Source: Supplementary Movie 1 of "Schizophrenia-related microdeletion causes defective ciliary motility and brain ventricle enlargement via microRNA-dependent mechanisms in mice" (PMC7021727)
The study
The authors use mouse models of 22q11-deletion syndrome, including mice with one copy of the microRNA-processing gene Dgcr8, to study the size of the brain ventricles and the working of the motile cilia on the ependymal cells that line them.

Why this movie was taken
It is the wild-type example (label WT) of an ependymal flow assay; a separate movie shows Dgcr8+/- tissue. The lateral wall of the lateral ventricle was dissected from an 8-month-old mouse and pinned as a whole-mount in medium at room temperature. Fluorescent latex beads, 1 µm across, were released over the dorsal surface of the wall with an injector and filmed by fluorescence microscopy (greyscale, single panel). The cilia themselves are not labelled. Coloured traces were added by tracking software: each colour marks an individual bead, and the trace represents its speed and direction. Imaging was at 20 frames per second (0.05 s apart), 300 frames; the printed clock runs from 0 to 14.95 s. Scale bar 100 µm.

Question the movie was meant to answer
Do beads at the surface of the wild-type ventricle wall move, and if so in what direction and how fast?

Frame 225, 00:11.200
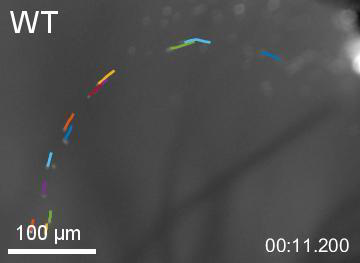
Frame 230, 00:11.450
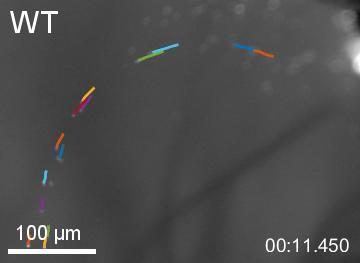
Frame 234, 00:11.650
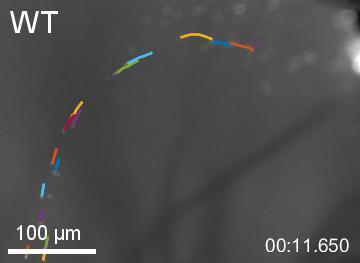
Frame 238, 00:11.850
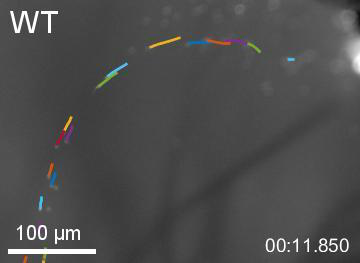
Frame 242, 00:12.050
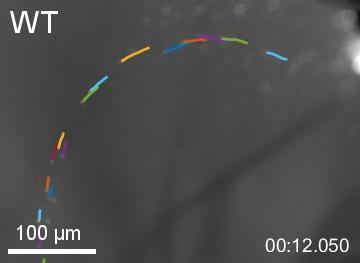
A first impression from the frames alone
The layer crossing the crest runs parallel to the distant downstream limb at a similar speed, so the curved route may be two superimposed flows. Seen: a blurred, untracked bead crosses the crest at about 10.3 s and continues almost straight over the mid-wall at 70-80 µm/s, slowing to about 45 near the dark band. A second repeats the crossing at about 14 s. Its heading is nearly that of the downstream limb, about 150 µm to one side, where tracked beads move at 65-90 µm/s. Inference: a broad background current of roughly 70-80 µm/s may cover both regions, with a faster sideways stream from the bright-body side superimposed at one height. The bend would then be where the sideways stream fades into the background, which would also explain slowing and turning at the same place. Either component could be ciliary and the other injector outflow, drift or return flow. If so, only one limb of the route measures ciliary function. The evidence is two beads of unknown height.

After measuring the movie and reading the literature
Two blurred beads cross the main bead stream
Above one mouse brain-ventricle wall, two out-of-focus beads cut across the main bead stream at about 75 degrees, but the stream's own speeds do not fit one common background current along the whole curved route, and when the two layers flowed could not be separated from how high they lay.

What could not be tested comes first. Sharp mid-wall beads appear only in frames 1-79 and the crossing beads only from about frame 195, so a difference in height cannot be separated from a change in time. No injector-off or cilia-arrest recording is available for this tissue.

The observation itself holds: two of two crossings are real. A blurred untracked bead enters at the top, passes the crest at about 10.3 s and runs straight down mid-wall; a second follows from frame 266. They travel at 66-78 µm/s and the first slows to 41-42. At the crest the stream moves (-134,+36), about 74 degrees away. Their heading matches the lower downstream limb within 6-8 degrees, but their speeds match it loosely. The first bead sharpens while it slows, so the slowing may reflect height.

The proposed meaning is not supported along the whole route. Before the crest, 18 of 18 stream tracks drift upward. At the crest 0 of 13 reach 60 µm/s downward; mid-turn 34 of 34 exceed it with a median of 87; the end has 62. A constant background plus a fading jet of fixed direction would draw a straight line in velocity space; the whole arc misses it by 28-32 µm/s rms, in the same pattern in three of three epochs. Two of two focused mid-wall beads go mainly left, and nine of nine equally blurred beads entering with the stream go left.

Some measurements favour the first reader. From the crest onward alone, the background model fits to 12-14 µm/s rms and implies 70-80 µm/s. Four of four blurred beads off the stream in this movie start downward. The first crossing bead keeps its course when nearly in focus, so focus alone does not set direction. I put the shared-background model at about 15%, a change in time at 20%, and a separate layer of a three-dimensional flow at 60%. Cause and height of that layer are untested.

The mutant movie shows the arc but no such crossing, and a different slow bead crossing its limb. The paper reports slower mutant beads and an ethanol control; its Figs 2 and 3, the passages read and the supplements searched show no crossing or layers. Its speeds are higher than those measured with the movie's bar, so absolute values need care. Curved local flows on this wall and height-dependent speed at ependymal explants are known. What is left is a two-bead example and a caution: record velocity at several heights at once before reading one focal plane as ciliary flow.

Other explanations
(a) Shared background about 70-80 µm/s plus a fading sideways stream: about 15%. For: lower-limb heading within 6-8 deg, the acceptable fit from the crest onward, 4 of 4 blurred off-stream beads heading down. Against: 18 of 18 tracks upward before the crest, 87 then 62 after it, curved whole-arc velocity plot, 2 of 2 focused mid-wall beads going left. A version confined to another height, or with a jet that turns, is not excluded.
(b) Change of off-stream flow with time: about 20%. For: focused beads are early, crossings late; point (d) above. Against: the crest stream is steady, vx -135, -140, -132 in three epochs, but that does not test the mid-wall.
(c) Injector outflow or medium drift carrying the crossing layer: within the best reading as to cause, or separately about 5%. The same bright body lies at the right edge where the streams start in both movies, while crossing beads enter from the top. Not testable here.
(d) Return flow in the dish as the cause of the crossing layer: plausible sub-case of the best reading, untested.
(e) Overlay, drift or noise: under 1%.

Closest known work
Nearest: PMC11870595 (opened, passages): bead flow on mouse lateral-wall explants has a main stream plus local microflows, straight and curved, turning abruptly between neighbouring cilia domains. Same: direction varies within a wall and routes curve. Left as new: two courses crossing at one image position with different focus, two beads in one movie.
PMC7017332 (opened, passages): third-ventricle explants have straight and bent flows and whirls mapped with 1 µm beads. Differs: other ventricle, no layers in the passages read.
PMC10442439 (opened, passages): flow near beating explant cilia measured 10-200 µm high; speed rises to about 100 µm, then falls. Differs: speed beside an explant, not direction over the wall.
PMC5510807, PMC5510810 (search summaries only): bead speed in airway cilia flow.

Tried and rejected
Speeds in a check (wrong scale). Sign of defocus from blur shape: crossing and entering beads tend to be flat discs, late B and Movie 2 bead 29 more peaked, suggesting opposite sides of focus; but motion streak, compression and unequal blur confound it, and some entering beads gave unstable ratios, so it is not used. Stationary blobs as wall-height markers: identity unknown. Low-threshold search of Movie 2 for straight downward blurred beads: none; a similar filter shows the faint Movie 1 beads. My first report gave the shared-background model 8%; the crest-onward fit raised it to 15%.

